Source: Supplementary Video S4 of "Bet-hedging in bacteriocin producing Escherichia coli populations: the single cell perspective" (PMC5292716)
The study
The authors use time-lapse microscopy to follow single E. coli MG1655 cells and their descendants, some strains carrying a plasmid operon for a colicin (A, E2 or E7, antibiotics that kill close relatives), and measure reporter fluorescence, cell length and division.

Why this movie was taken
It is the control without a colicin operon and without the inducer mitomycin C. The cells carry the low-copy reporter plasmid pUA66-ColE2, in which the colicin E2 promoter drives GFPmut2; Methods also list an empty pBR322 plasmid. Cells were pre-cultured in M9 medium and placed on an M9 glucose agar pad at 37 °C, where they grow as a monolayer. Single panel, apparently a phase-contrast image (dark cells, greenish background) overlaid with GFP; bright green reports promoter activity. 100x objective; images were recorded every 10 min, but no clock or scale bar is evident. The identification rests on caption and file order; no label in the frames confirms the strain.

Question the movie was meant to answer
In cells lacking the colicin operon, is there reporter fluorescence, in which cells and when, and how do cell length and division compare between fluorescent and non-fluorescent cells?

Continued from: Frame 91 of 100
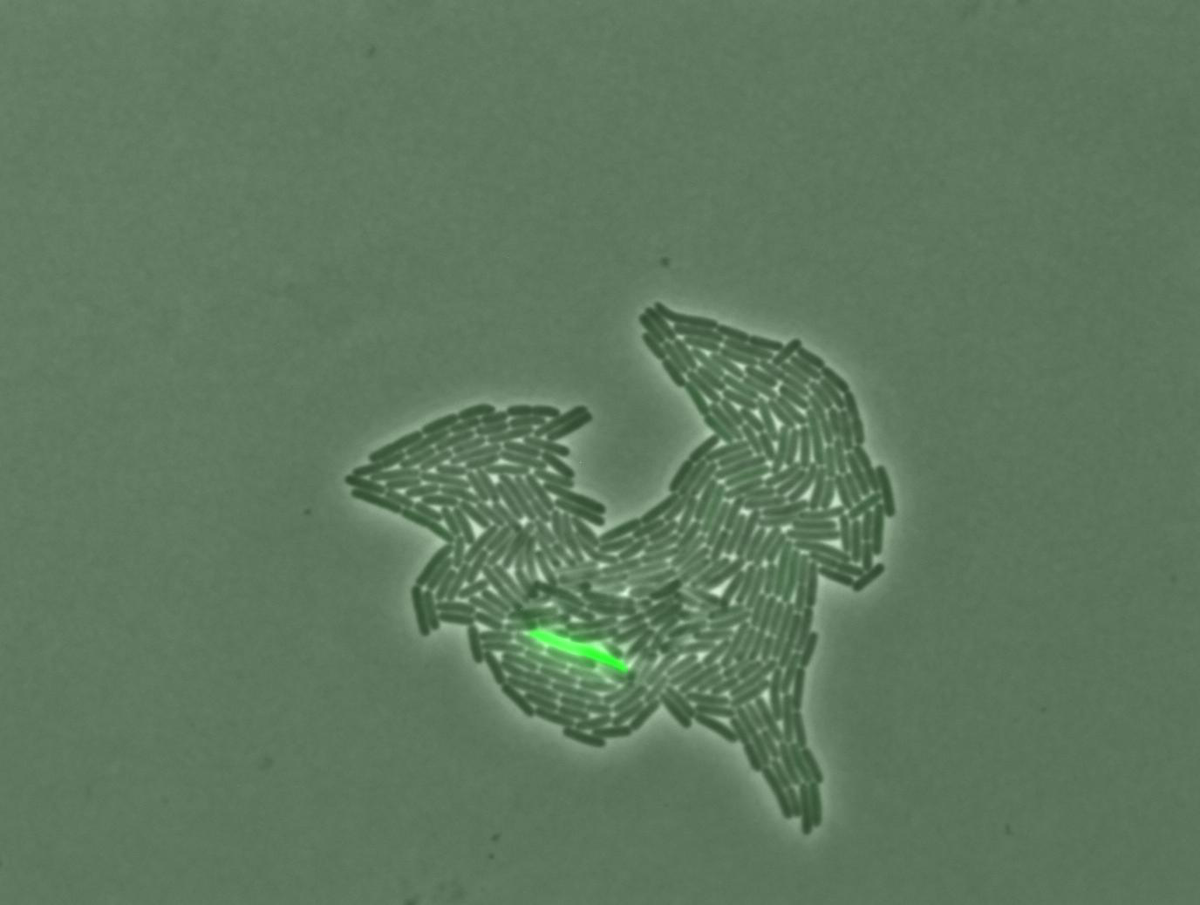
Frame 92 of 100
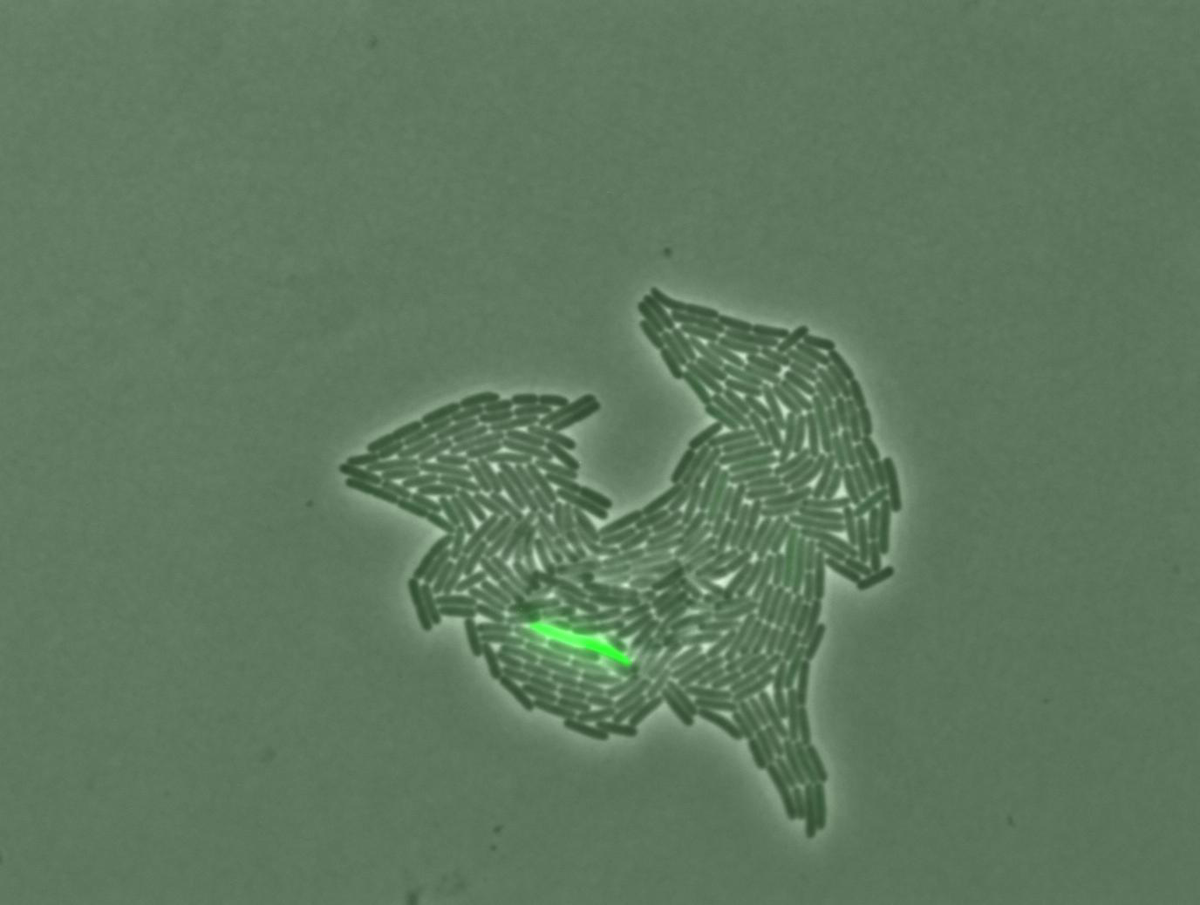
The dim cells keep elongating and the colony keeps spreading, while the bright cell grows only slightly. It gained perhaps 2-3% in length, near the limit of measurement, and bowed a little more, probably because its neighbours are pressing on its flank. It remains intact with no resolved septum and GFP near saturation, so a SulA block with impaired growth stays plausible but unproven.

Crowding is being relieved in two ways. At the lobe's outer edge, a second rod was pushed out of the curved row and now lies end to end with the one that slipped out earlier, starting a new outer layer. Among the rods between the bright cell and the bay, the dark overlapping patch has broadened, which supports local stacking out of the monolayer. Both arm tips also advanced by roughly half a cell width.

Weak GFP has become somewhat clearer in adjacent, near-normal-length rods at the opposite arm's neck. They are perhaps relatives, but growth would only dilute inherited GFP, so slight new promoter activity is likely. No cell is newly strongly induced.

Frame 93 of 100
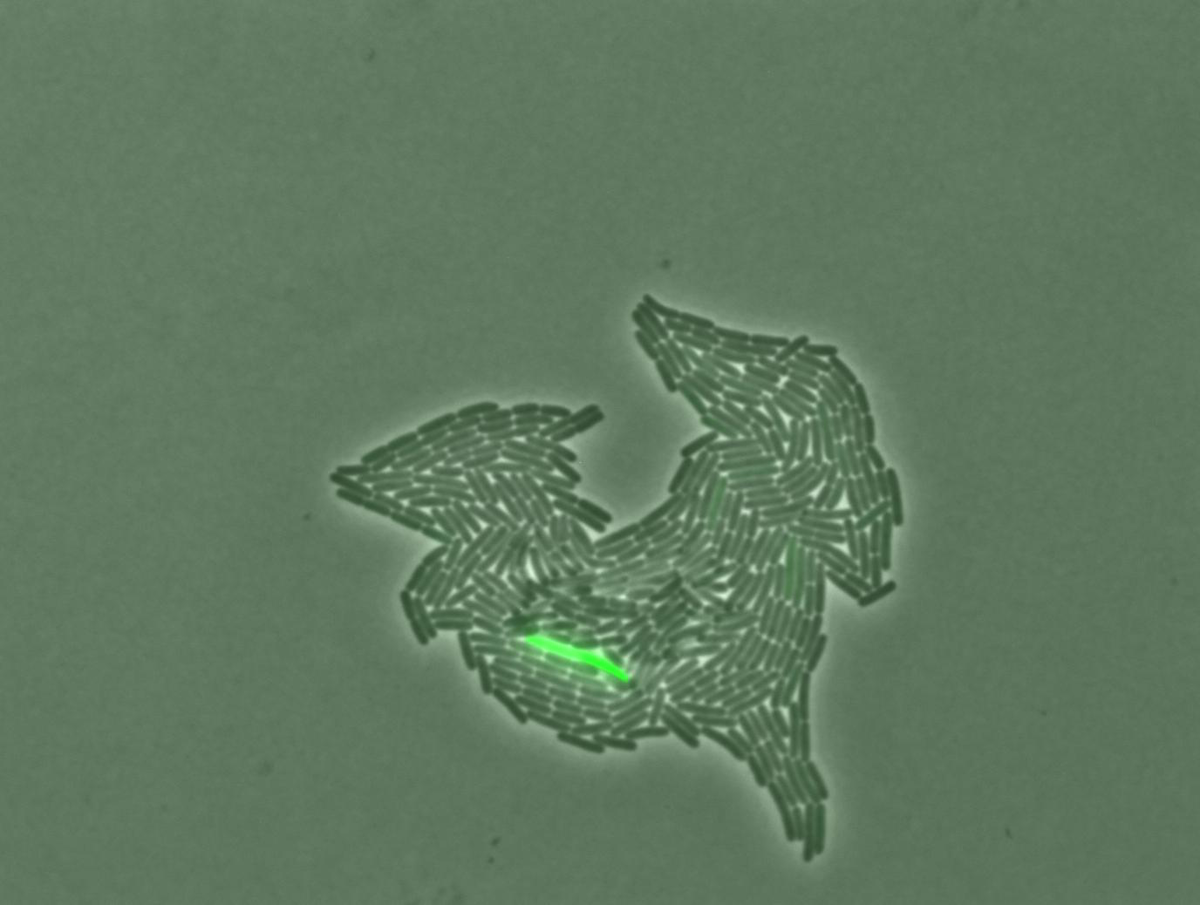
The dim cells keep driving the colony outward, while the bright cell gains only about 2-3% in length over these 10 minutes, near the limit of measurement. It stays intact with no resolved septum and GFP near saturation, turning slightly with its neighbours, so a SulA block with impaired growth remains plausible but unproven.

The clearest rearrangement is at the notch between the lobe and the next row. A slanted rod at the lobe's edge swung flat along the border, and a short rod now stands upright behind it, so the lobe is merging with its neighbours. Growth from both sides probably pushed these rods into the remaining free space. The near arm's tapered end advanced by about a cell width, and the other tips by less.

Weak GFP has brightened in one rod near the bay's inner edge and again in the rods at the opposite arm's neck. Weak cells in the near arm did not brighten in step, so promoter firing is more likely than a change of focus. These rods remain near normal length, and no cell is newly strongly induced.

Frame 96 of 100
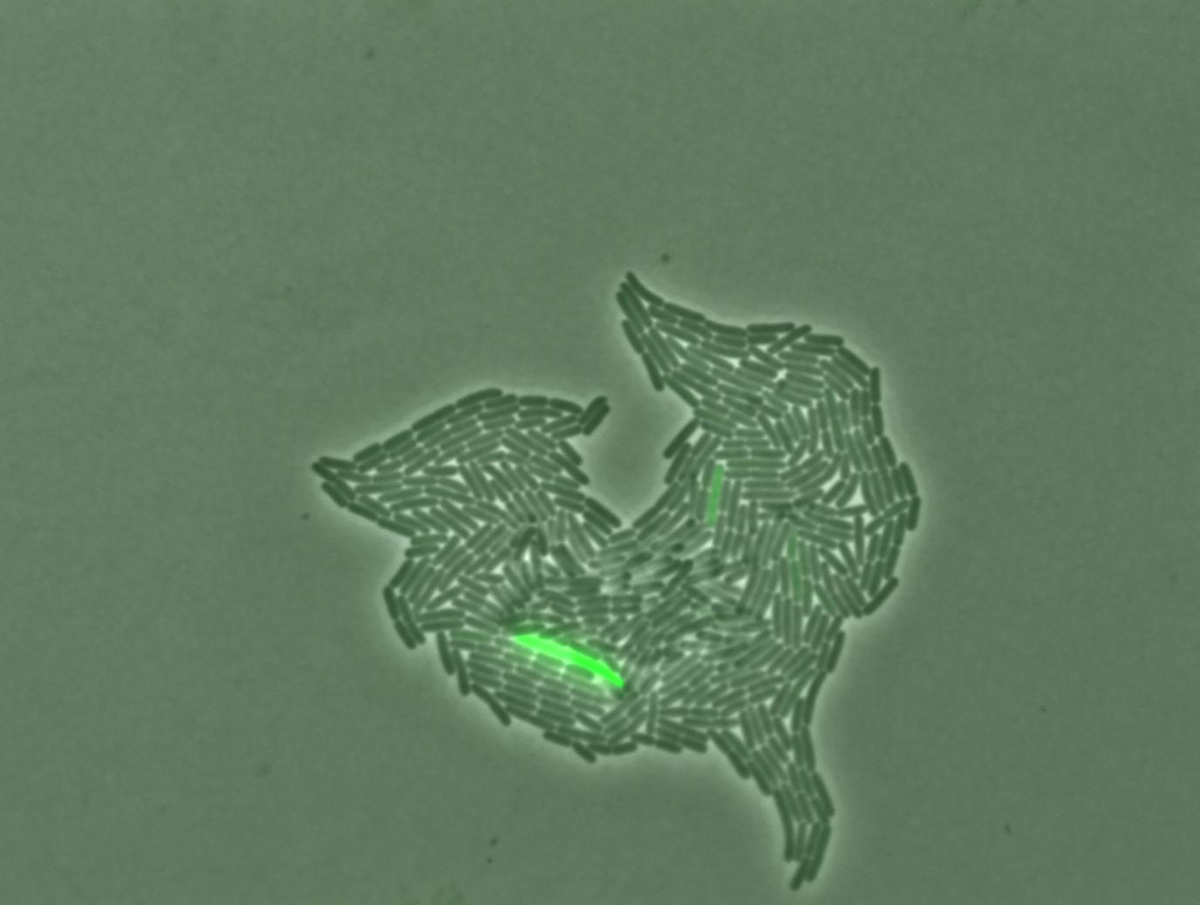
A second cell has now clearly switched on the colicin E2 promoter. The rod near the bay's inner edge roughly tripled in GFP over these 30 minutes while lengthening by only 10-20%, so it is making GFP much faster than growth dilutes it. This cell belongs to the line of weak rods that has glowed faintly in the opposite arm since about 10 h, so its strong firing arose on a long-lasting low-level background, unlike the first bright cell, which came from a dim row. Inherited damage or a partly lowered LexA level could link the two stages, though chance is possible. The rod is longer than most neighbours and shows no clear septum, but it may simply be late in its cycle, so a SulA block is not established. The weak rods at the opposite arm's neck rose only slightly and have levelled off.

The original bright cell gained roughly 5-10% in length, still intact, undivided and saturated, and bowed further.

Crowding is pushing more cells out of the monolayer: overlap between the bright cell and the bay spread, and dark rods now cross a former gap near the near arm's base. The opposite arm's lower corner swung inward, narrowing the notch beside the tail-like projection.

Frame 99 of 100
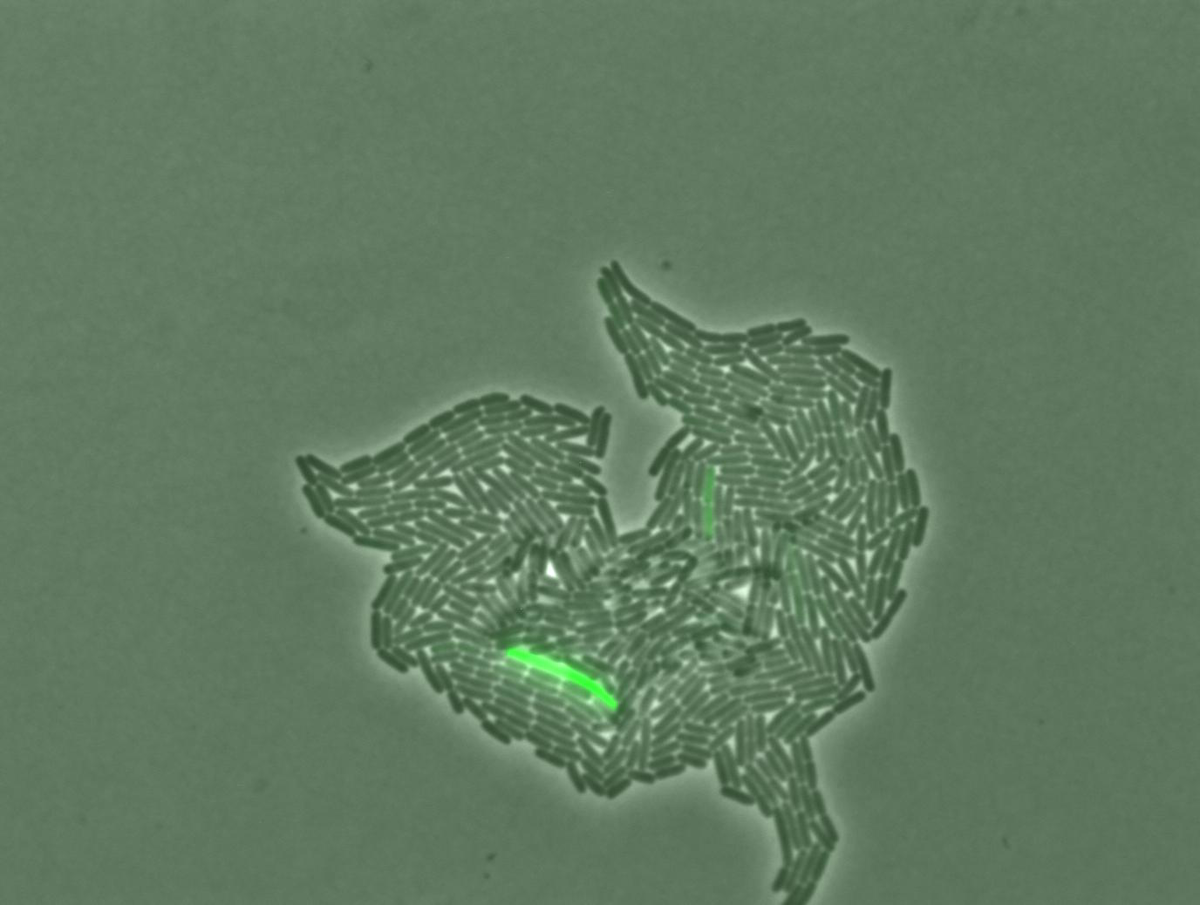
The second induced cell is still elongating, by about 15-20% over these 30 minutes, but its GFP no longer climbs. The slight dimming in the last frames is shared by the other weak rods, so it reads as variation between frames rather than loss. A level held against this much growth means that synthesis now roughly matches dilution: its promoter is still active but no longer accelerating. The cell is about twice as long as a typical neighbour, so its division is late, and a faint notch in GFP at midcell is the first hint that it may now be dividing.

The original bright cell lengthened by only about 6%, bowed further, and stays intact, undivided and near saturation. Two cells with the same promoter active are thus elongating at different rates, so reporter activity alone doesn't set growth.

Dim cells near the bright cell's outer end pushed the colony edge outward by about a cell width or more, folding rows into a chevron. A gap opened beside the overlapping rods toward the bay, probably as cells turned or climbed over others. The bay narrowed as its bordering rods swung upright.

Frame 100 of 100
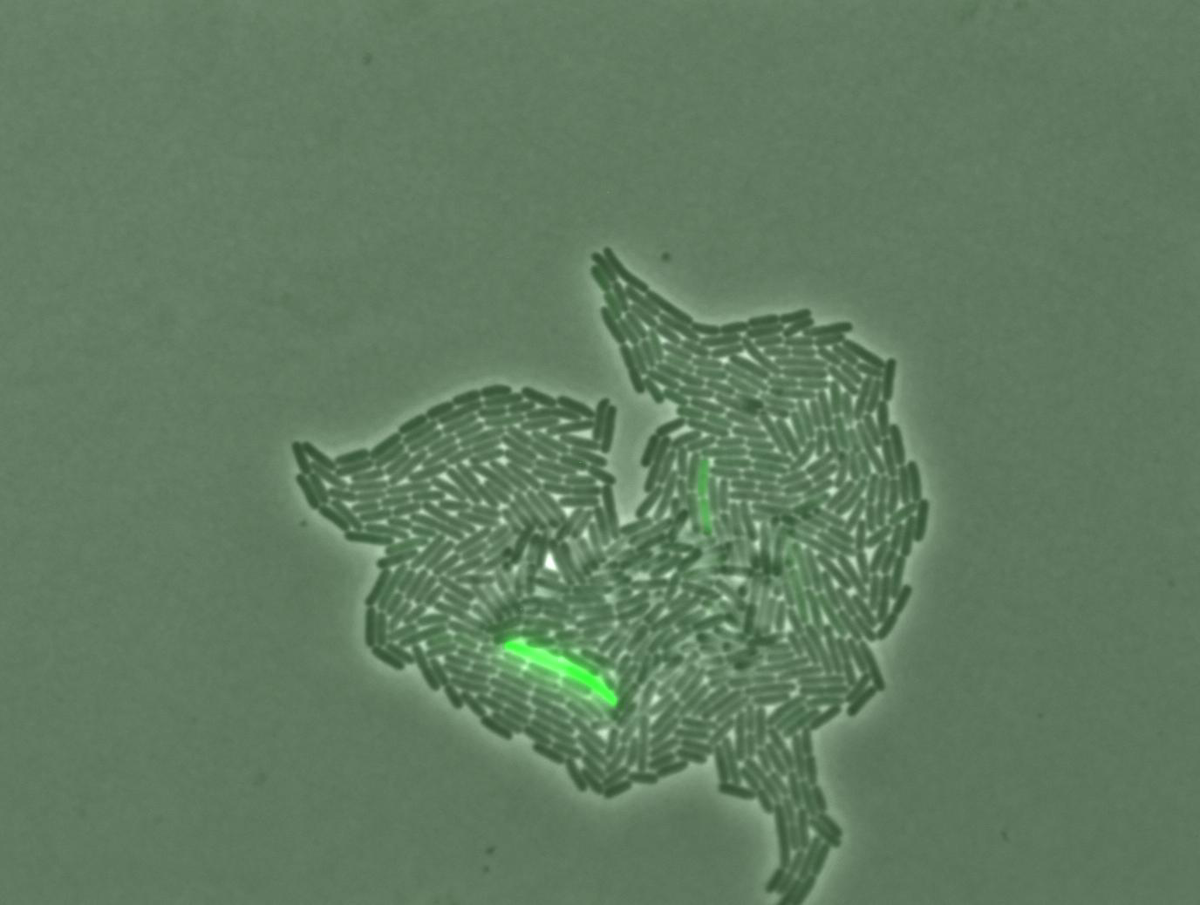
The second induced cell is dividing. It was nearly straight 10 minutes ago and is now kinked at its middle, where a gap has opened in both its phase-dark body and its GFP, leaving two halves of similar length. Whether the daughters are fully separated is not resolved. FtsZ was thus at most delayed: the cell reached about twice a typical neighbour's length first, which argues against a lasting SulA block here. Its GFP is about where it was 30-40 minutes ago.

The original bright cell gained perhaps 2-3% in length, within error, and ends the movie intact, near saturation and with no resolved septum, about three to four times as long as a typical neighbour.

Around the crowded centre, rods closed one of the two gaps, probably by elongating and turning into it, while the other gap stayed open. The arm tips advanced again.

Without a colicin operon or mitomycin C, then, rare cells still activate the colicin E2 promoter. Strong, sustained activity accompanied elongation without division in one cell, moderate activity a delayed division in another, and weak activity mostly near-normal length. Spontaneous SOS induction is the likely cause, though DNA damage was not measured, and in other work LexA-controlled genes, colicin genes among them, fired in rare cells even without RecA (PMC2994835).

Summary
One *E. coli* cell founded a microcolony of several hundred over about 16.5 h (10 min per frame). Cells elongated along their sides and divided at midcell, about every hour and a half at first and a little over two hours later. Elongation against pad friction and neighbours hinged fresh division sites, buckled rows and, from about 10.7 h, apparently pushed rods over one another.

The colicin E2 promoter was silent until about 5 h, when one of two sisters began to glow weakly. The other followed, and both divided late, by about 7 h. The one strongly induced cell was not their descendant: it was born at about 6.8 h in a neighbouring dim row and brightened steeply from about 7.7 h. It never resolvably divided. From 10 h to the end it slightly more than doubled in length, finishing three to four times a typical neighbour's length, bowed and intact. A second, moderately bright cell arose at about 15.5 h from a line of cells weakly fluorescent since about 10.2 h. Its GFP plateaued, and it was dividing at midcell in the last frame, at about twice a typical neighbour's length.

From other work, damage-activated RecA triggers LexA cleavage, releasing both this promoter and SulA, which blocks FtsZ. Spontaneous SOS induction is the likely cause here but was not measured; colicin promoters can also fire by chance without RecA (PMC2994835).

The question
Yes, there is reporter fluorescence, but it is rare: one strong cell (brightening from frame 47, strong by frame 53, followed in frames 60–100), one moderate late cell (frames 93–100) and scattered weak cells (two sisters from frames 31–40, a line in the opposite arm from frame 62, others from frame 86). Most cells stay near background and keep dividing at ordinary lengths. The strong cell was of ordinary length when it lit up, then lengthened without a resolved division (frames 60, 83, 91, 100). The moderate cell divided late and long. The weak sisters divided some 40–50 minutes late; other weak cells are near normal length. The movie answers clearly whether, where and when; only partly how length and division compare, because it shows one colony, a saturated signal and just one strong cell, whose septa could be hidden by glare and overlap.

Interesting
1. The strong cell grew at a near-normal pace while it was lighting up, then slowed to a doubling time of about 8 h (10–12 h) and partly recovered to about 5–6 h, against a little over 2 h for the colony. SulA alone normally spares elongation, so damage or expression burden may also act. The slow growth is fairly certain; its cause is not. Test: track many such cells with and without *sulA*, with a DNA double-strand-break marker and unsaturated GFP.

2. Induction took two routes: the strong cell rose from a dim lineage within an hour of birth, while the second came from a line that had glowed weakly for about five hours. The weak sisters' own daughters never lit up. This could reflect fresh against inherited damage, or promoter noise. Kinship is fairly certain from frame-by-frame tracing; cause is not. Test: lineage tracking with a second SOS reporter, plus *recA* deletion or uncleavable LexA.

3. Rods first overlapped beside the bright cell's inner end (from about frame 66; clearer by frame 83), and that cell's own inner half later looked tilted out of the layer. A slow, undividing cell might obstruct its neighbours' flow, but the site also lies near the colony's centre, where *E. coli* microcolonies normally first leave the plane (PMC4208374), so crowding alone may suffice. Confidence in a role for the filament is low. Test: map first overlaps in 3D across colonies with and without filaments.

